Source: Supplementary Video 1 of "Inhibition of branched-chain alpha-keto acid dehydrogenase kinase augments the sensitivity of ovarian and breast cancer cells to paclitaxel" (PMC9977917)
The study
The authors test whether blocking BCKDK, a mitochondrial kinase that controls breakdown of branched-chain amino acids, alters how cultured human ovarian and breast cancer cells respond to paclitaxel, a drug that acts on microtubules.

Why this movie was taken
It is the paclitaxel-alone condition, for comparison with movies of paclitaxel plus the BCKDK inhibitor DCBC. MCF-7 breast cancer cells in a 96-well plate received 9.5 nM paclitaxel (the IC50 in growth assays), with no BCKDK inhibitor. MCF-7 was chosen because its cells are flat in interphase, so rounding for mitosis is easy to see. Single greyscale panel; no fluorescent marker is described. In the methods, images were collected every 17 min for 24 h after paclitaxel was added; the results text instead says filming followed 48 h in the drugs, so the time of the first frame is unsure. One second of video is 8.5 min of real time. No clock or scale bar is visible in the first and last frames.

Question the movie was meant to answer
How do cell shape and division behave over time in paclitaxel alone, and what becomes of individual cells?

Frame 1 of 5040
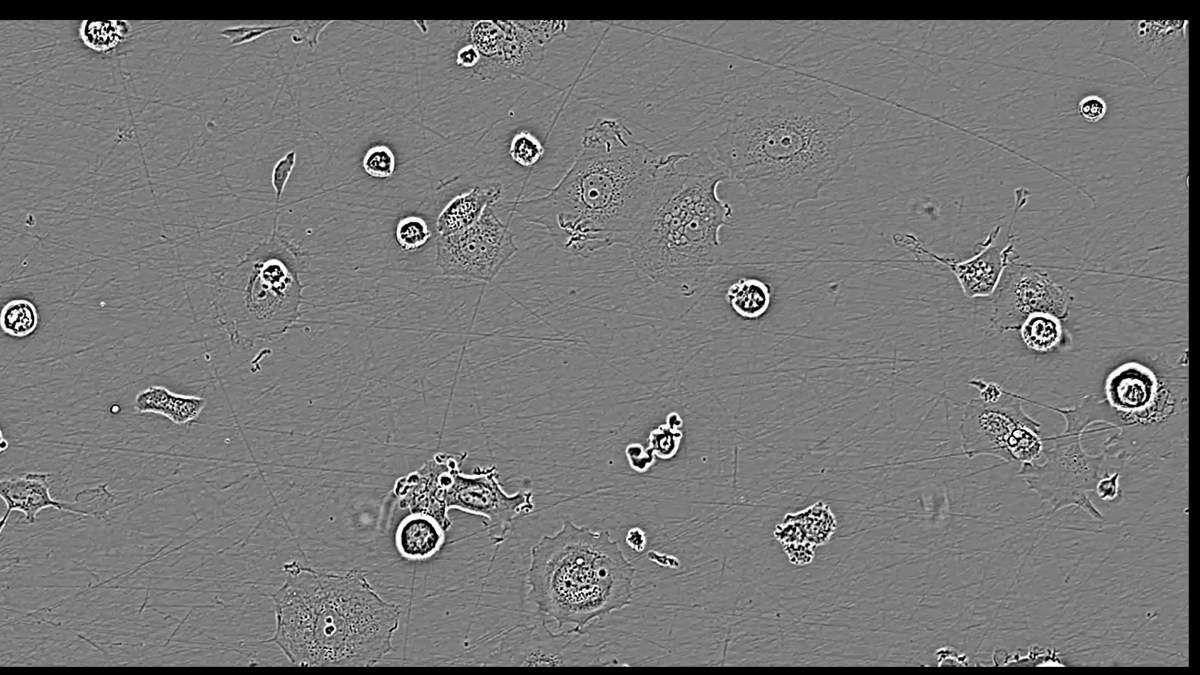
These MCF-7 breast cancer cells grow attached to plastic, and their division depends on the polymer paclitaxel binds. In interphase, microtubules and actin hold a cell flat. At mitosis the cell loosens its adhesions and rounds up, and dynamic microtubules build a spindle that must attach every chromosome before the checkpoint permits anaphase. Paclitaxel stabilises microtubules. In other work, low nanomolar doses give multipolar spindles and missegregation (PMC10602348), and higher doses a long arrest that ends in death or in slippage back to interphase without division. The movie follows these fates without the BCKDK inhibitor.

The population is already sparse and mixed. Several cells are in interphase, very widely spread with thin ruffled margins, and in some a nucleus with dark nucleoli is clear. Such large, flat cells could be polyploid survivors of failed divisions, but with no DNA label that is a guess. Other cells are compact and round with bright phase-like rims. The larger, smoother ones may be in mitosis, while the small ones with coarse, clumped contents may be dying or dead, and one frame cannot separate these. The lobed, blebbed clusters could be cells breaking up or living cells with a strongly contractile cortex. Neither settles when filming began.

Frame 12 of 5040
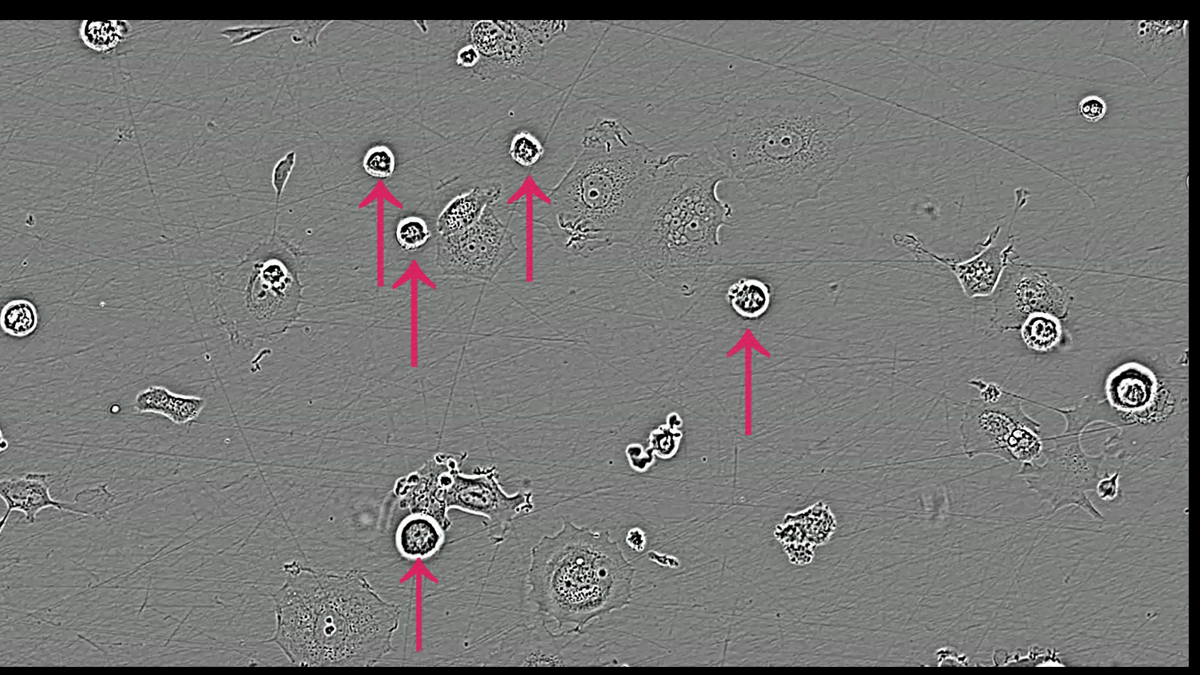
The cells did not visibly change. At this playback rate the interval is only about three minutes, shorter than the 17 min between exposures, so the same exposure is probably still on screen and the stillness says nothing about whether any cell is arrested.

What is new is that the authors' arrows single out five rounded cells. Four are compact with coarse, dark contents, and one is larger and smoother, pressed against a ruffled, spread neighbour. Since MCF-7 was chosen because mitotic rounding is easy to see, the authors probably follow these as cells held in mitosis, with paclitaxel-damped microtubules leaving the spindle checkpoint unsatisfied. That makes my reading of the small, clumped cells as dying less secure, though the arrows do not disprove it. Their later behaviour should help: dividing or flattening again would show that a cell is alive, blebbing and fragmenting would indicate death, and staying round and motionless would remain ambiguous.

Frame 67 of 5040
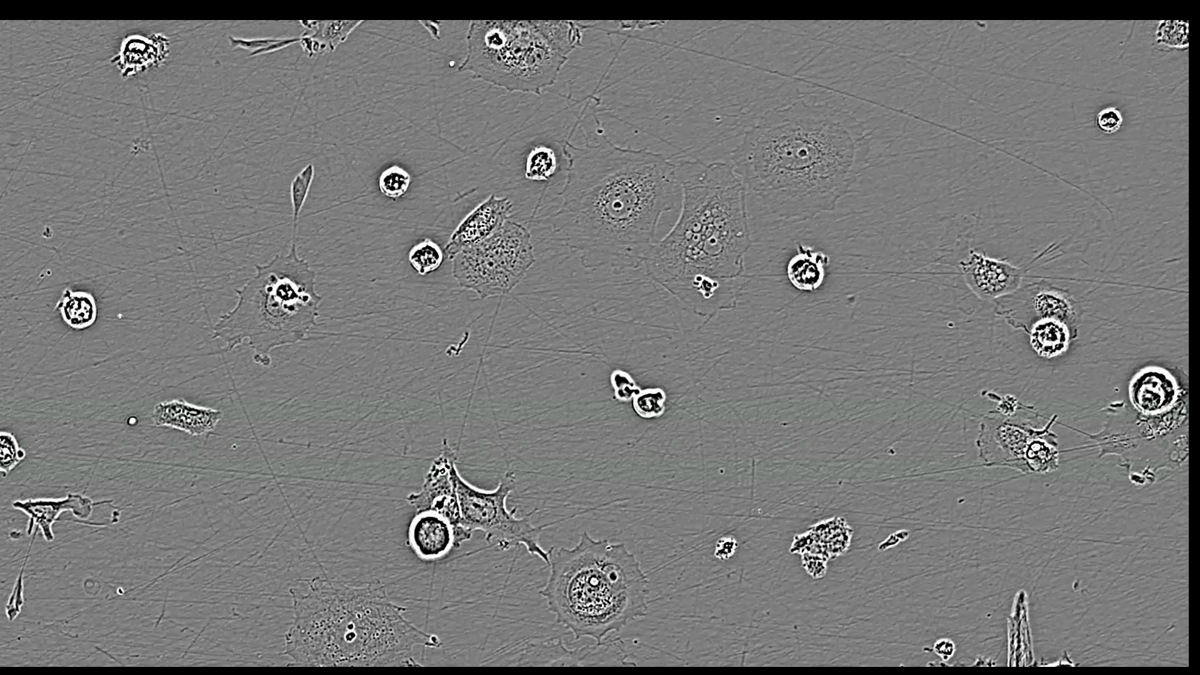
Interphase cells remake their edges within this one roughly 17 min exposure step, while the five arrowed cells stay round. The broad cells beside the upper arrowed cells lose their folded ruffles and lie flat, the long-armed cell on the right draws in its processes, and the ruffled pair touching the large rounded cell settles into concave edges with pointed ends. Actin and adhesion turnover is therefore still active, and such cells are alive in paclitaxel.

None of the arrowed cells divides or flattens. One step is too short to prove arrest, since normal mitosis often takes about an hour. The large one keeps its smooth outline beside its neighbour, fitting mitosis. The rightmost arrowed cell has moved relative to the attached cells and carries small blebs on one side. Unarrowed round cells and the lobed cluster moved too, probably loosely attached and drifting rather than crawling. The displaced round cell near the upper left now looks ragged and blebbed, probably dying.

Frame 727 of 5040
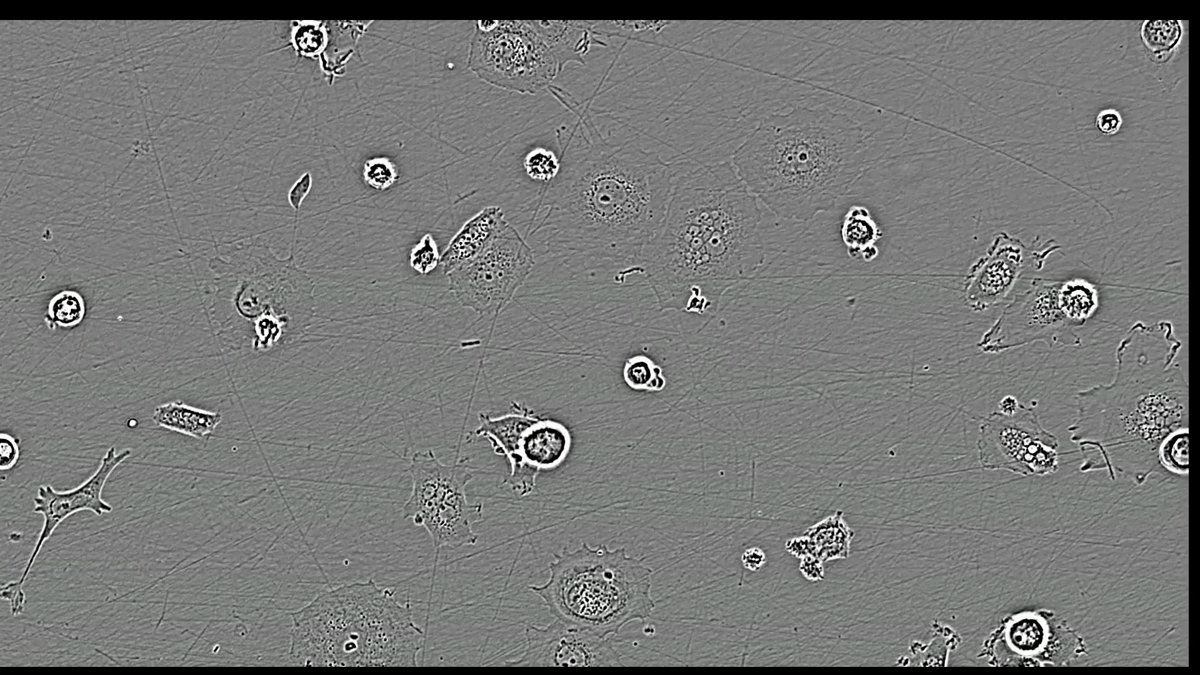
The cells held in the round state neither divide nor flatten for about three hours, while attached neighbours crawl and respread. The large arrowed cell keeps its smooth outline throughout, longer than the roughly one hour of a typical mitosis. That fits a spindle checkpoint kept active by paclitaxel-damped microtubules, although no spindle is visible. Its two attached neighbours separate: one flattens and stays behind, while the other moves off with the round cell, probably towing it. The four compact arrowed cells stay round too. The rightmost keeps drifting with changing blebs and the one beside the spread pair turns irregular, so they could be arrested or already dying.

The ragged upper-left cell that I called probably dying elongates and crawls toward its neighbour, so it was alive; it then appears to round up, by mitotic entry or simple retraction. At the right edge, a spread cell throws out broad ruffled lamellae as the round cell on it shifts position, so actin-driven motility clearly continues.

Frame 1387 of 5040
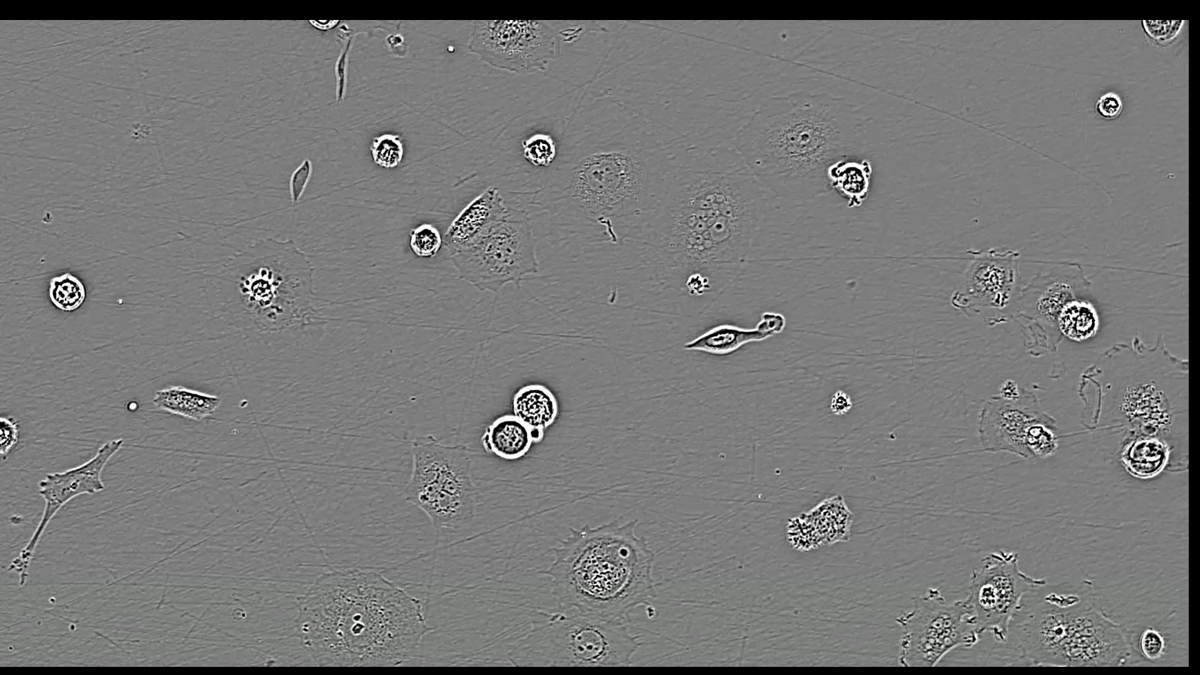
A rounded cell near the lower right leaves the round state, which none had clearly done before. It stays smooth until about 3.7 hours into the movie, breaks into unequal lobes within one 17 min exposure step, and over the next hour resolves into several small rounded bodies that move apart on and among flat, ruffled cells. This fits mitotic exit through an irregular, probably multipolar division, since low-dose paclitaxel gives multipolar spindles in other breast cancer cells (PMC10602348), but its flat neighbours prevent a safe daughter count.

The central blebbing round cell, a lobed cluster in the first frame, stays compact for over two hours, then stretches into a tapered, crawling cell without visibly dividing. That could be slippage out of mitosis, or rounding that was never mitotic.

The large arrowed cell remains round about 6.5 hours into the movie, strengthening the case for prolonged arrest. Its attached neighbour, which I thought it was towing, itself rounds up beside it at about 4.5 hours, perhaps entering mitosis; the pair are therefore not its daughters. The compact arrowed cells also persist without dividing or flattening, the rightmost still blebbing and drifting until it rests on a broad flat cell at the upper right, so their viability remains unresolved.

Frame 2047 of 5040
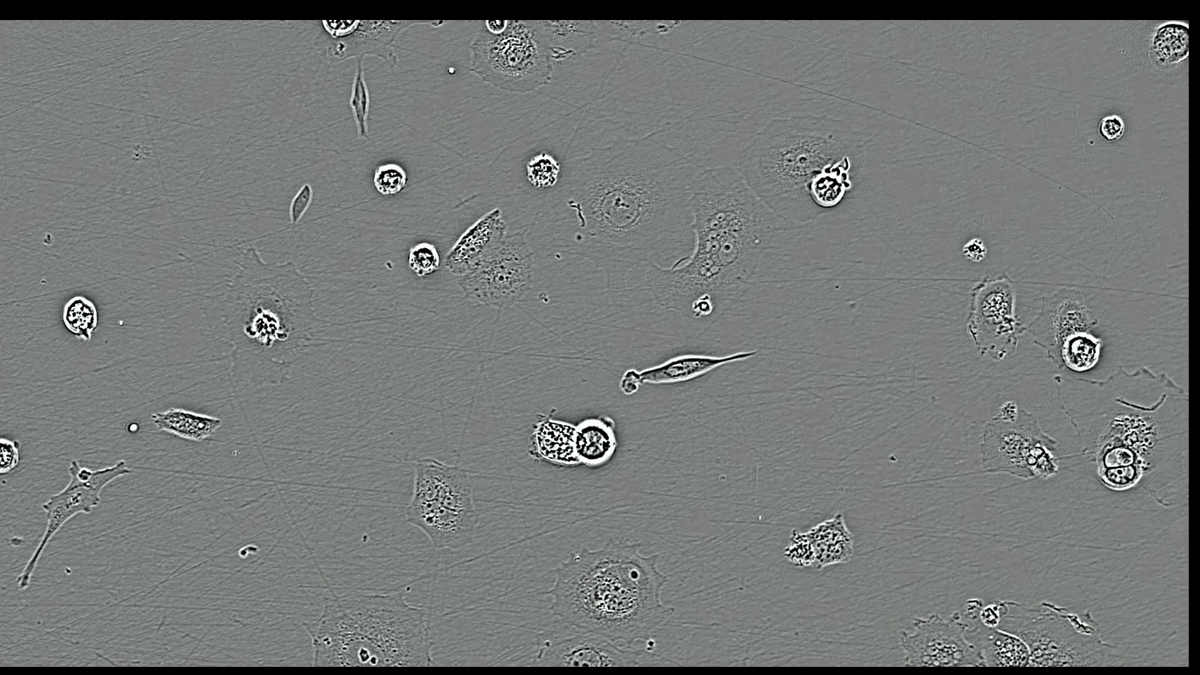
One of the two touching round cells leaves the round state. Both stay round and full-sized for about two and a half hours while the arrowed one turns coarse inside; they then shift over each other, and the coarse one spreads into a granular, ruffled cell within roughly half an hour while its partner stays round. The pair remains two bodies and I see no cleavage furrow, so this fits mitotic slippage: in other work, cells held by paclitaxel can slowly lose cyclin B despite an active checkpoint and re-adhere without dividing. The texture suggests that the spread cell is the long-held arrowed one, though their overlap leaves some doubt.

At the right edge, the round cell lying on the broad ruffled cell now shows two compartments pressed together inside one shared rim, and has done so for well over an hour. It already held an off-centre inner body in the first frame, so a cell within a cell or a large vacuole is at least as likely as a delayed division.

The tapered central cell reverses, its bulbous end now pointing the other way, so it remains motile without visibly dividing. The compact arrowed cells near the spread pair still neither flatten nor clearly fragment after nearly ten hours, too long for a normal mitosis, leaving prolonged arrest or death.

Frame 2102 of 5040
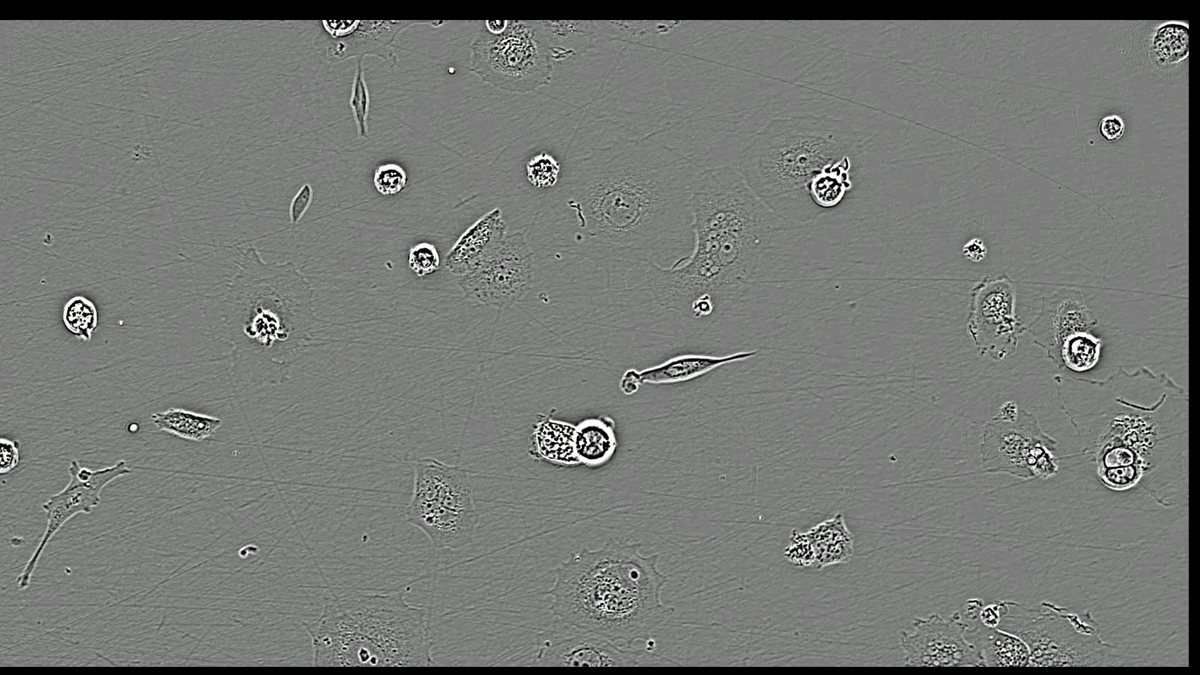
The cells show almost no change because nearly the whole interval repeats a single exposure. Even the free-floating round cells and the ruffled edges of the spread cells stay identical until the next exposure arrives, just as the interval ends. This stillness is therefore not evidence that paclitaxel has stopped motility or is holding any cell in mitosis.

That one new exposure leaves the open questions as they were. The newly spread, granular cell is still spread beside its smooth round partner, its corners only a little blunter, so its probable slippage out of mitosis is neither strengthened nor weakened. The body on the broad cell at the right edge keeps its two compartments inside one rim, the compact round cells neither flatten nor fragment, and the broad upper-central cell flattens a folded edge, so interphase motility continues.

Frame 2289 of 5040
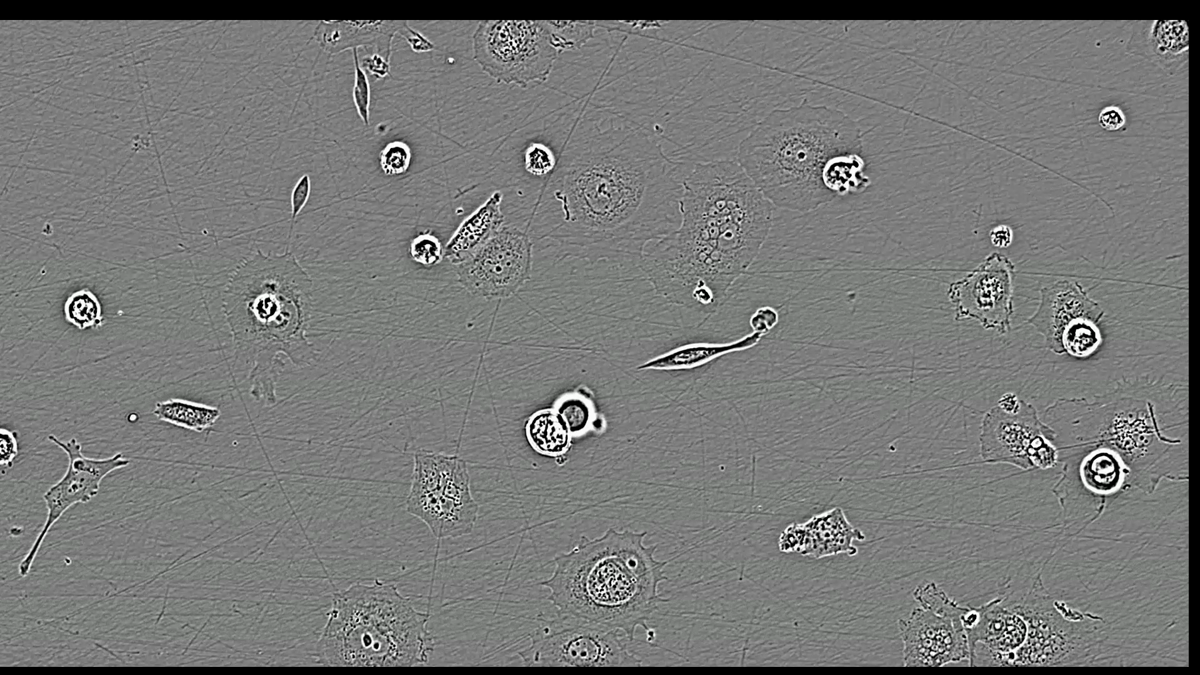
Paclitaxel-treated cells prove able to reverse apparent exits from the round state. Over nearly an hour, the granular cell of the touching pair draws in its ruffled edge, becomes round within two exposure steps and stays round, without a visible furrow. My reading of its spreading as mitotic slippage is therefore weakened: a slipped cell would normally stay flat. It may have spread only briefly, through changing cortical tension or adhesion, and its coarse texture leaves early death possible. Its smooth partner remains round, with small blebs.

The two-compartment body at the right edge rounds up again into a single profile containing an inner ring, much as it looked in the first frame, so its compartments were not a completed division. One cell lying inside or under another would explain both views better than furrow regression; entosis is known in MCF-7, mainly when cells lose their matrix (PMC12524069), but this view cannot show it.

The tapered central cell briefly carries bulbs at both ends, then keeps only the opposite one, so it repolarises while alive. The compact arrowed cells neither flatten nor divide; small surface blebs come and go, leaving arrest or dying unresolved.

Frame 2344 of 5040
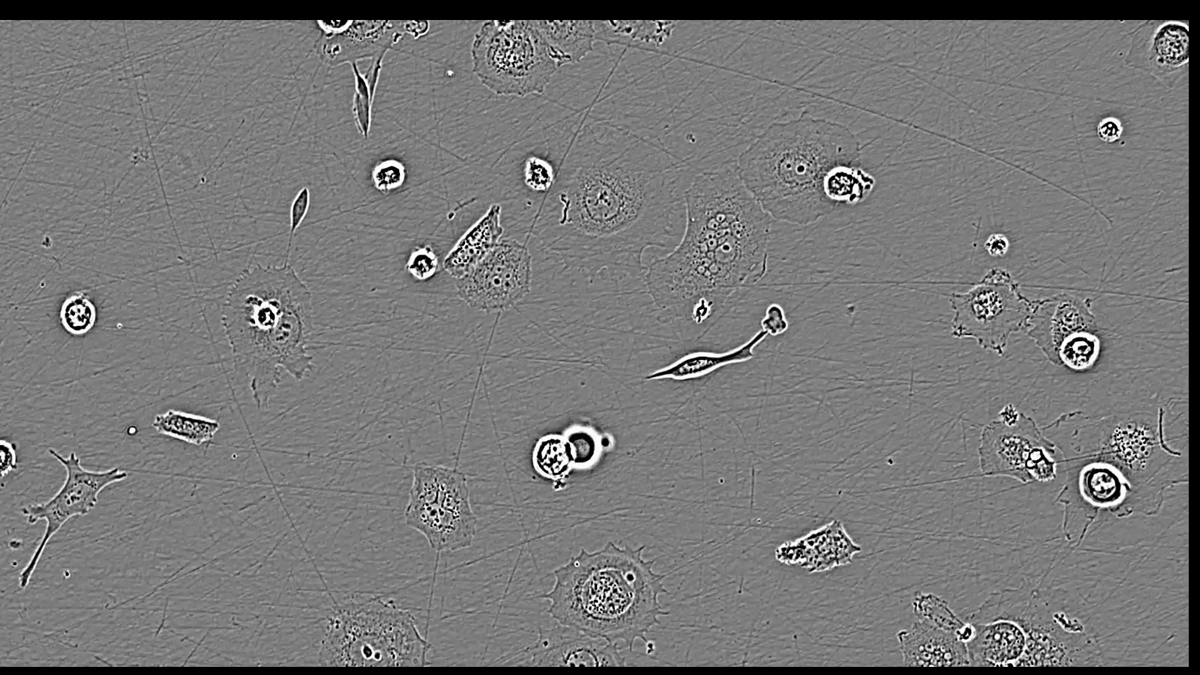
Over about one exposure step, the cells remodel their surfaces without visibly changing fate. The granular cell of the touching pair stays round beside its smooth partner, with small blebs but no furrow, so its earlier spreading still looks temporary rather than a completed slippage. Persistent rounding fits paclitaxel-prolonged mitosis, but its coarse contents leave dying possible.

The tapered central cell advances toward its bulbous end, which becomes lobed as the thin tail follows. This is probably actomyosin-driven protrusion and retraction. Flat cells are active too: one near the right edge extends toward its neighbour until their margins nearly meet, and a broad central cell pulls one side into a concave, ruffled edge.

Blebs enlarge around the round body lying on the spread cell at the left, perhaps showing deterioration, though blebbing alone does not prove apoptosis. The compact arrowed cells change outline only slightly, and the ringed body on the broad cell has not visibly divided. The common displacement of attached cells is a field shift, not migration.

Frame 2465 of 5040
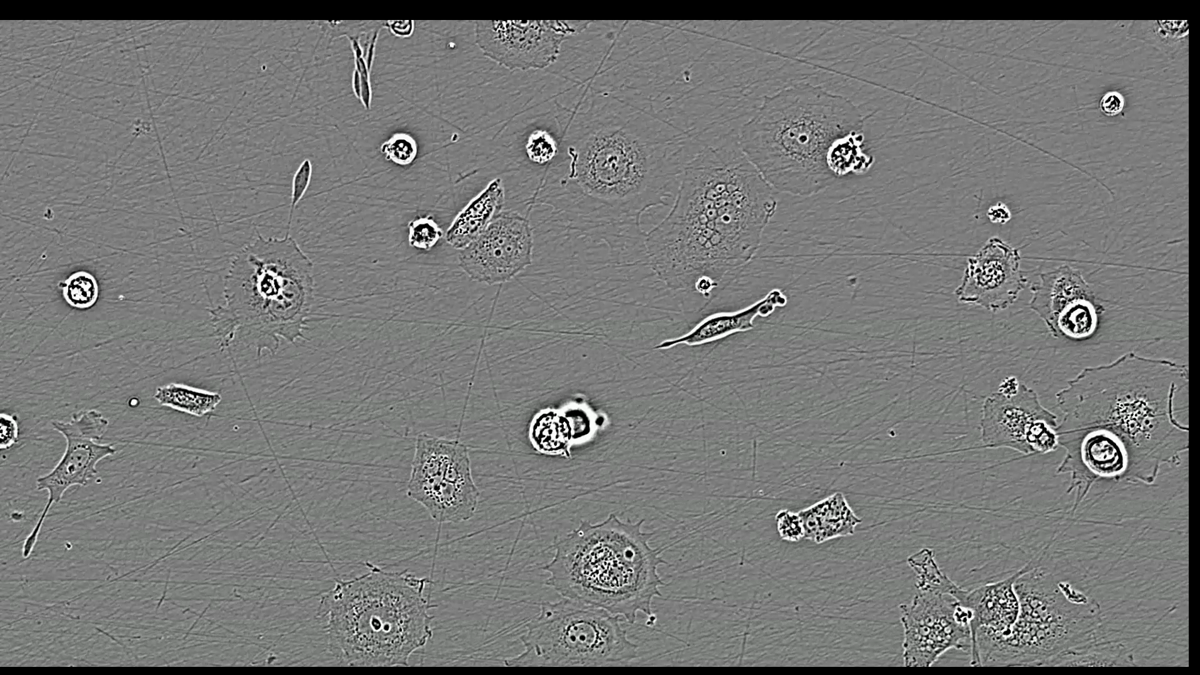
Over about two exposure steps, flat cells respread while the round bodies lying on two of them bleb more vigorously without changing fate. The broad cell at the right edge pushes a wide lamella outward within one step, probably by actin assembly, and still carries the ringed round body undivided. The long-armed cell at the left draws in side arms and broadens, while the tapered central cell thickens as its bulb shrinks.

The round bodies on the left spread cell and the upper-right flat cell carry clustered blebs. The upper-right one is the rightmost arrowed cell, which has drifted there; its blebs have come and gone since early in the movie, so this new cluster adds little to the case for dying, and I see no clear fragmentation.

Near the lower right, the ruffled cell resolves into a small, round, coarse body touching a flat, angular cell. I see no furrow, so a neighbouring cell pulling in its edge is as plausible as unequal division.

The touching pair and compact arrowed cells stay round with small, changing blebs, leaving arrest or dying unresolved.

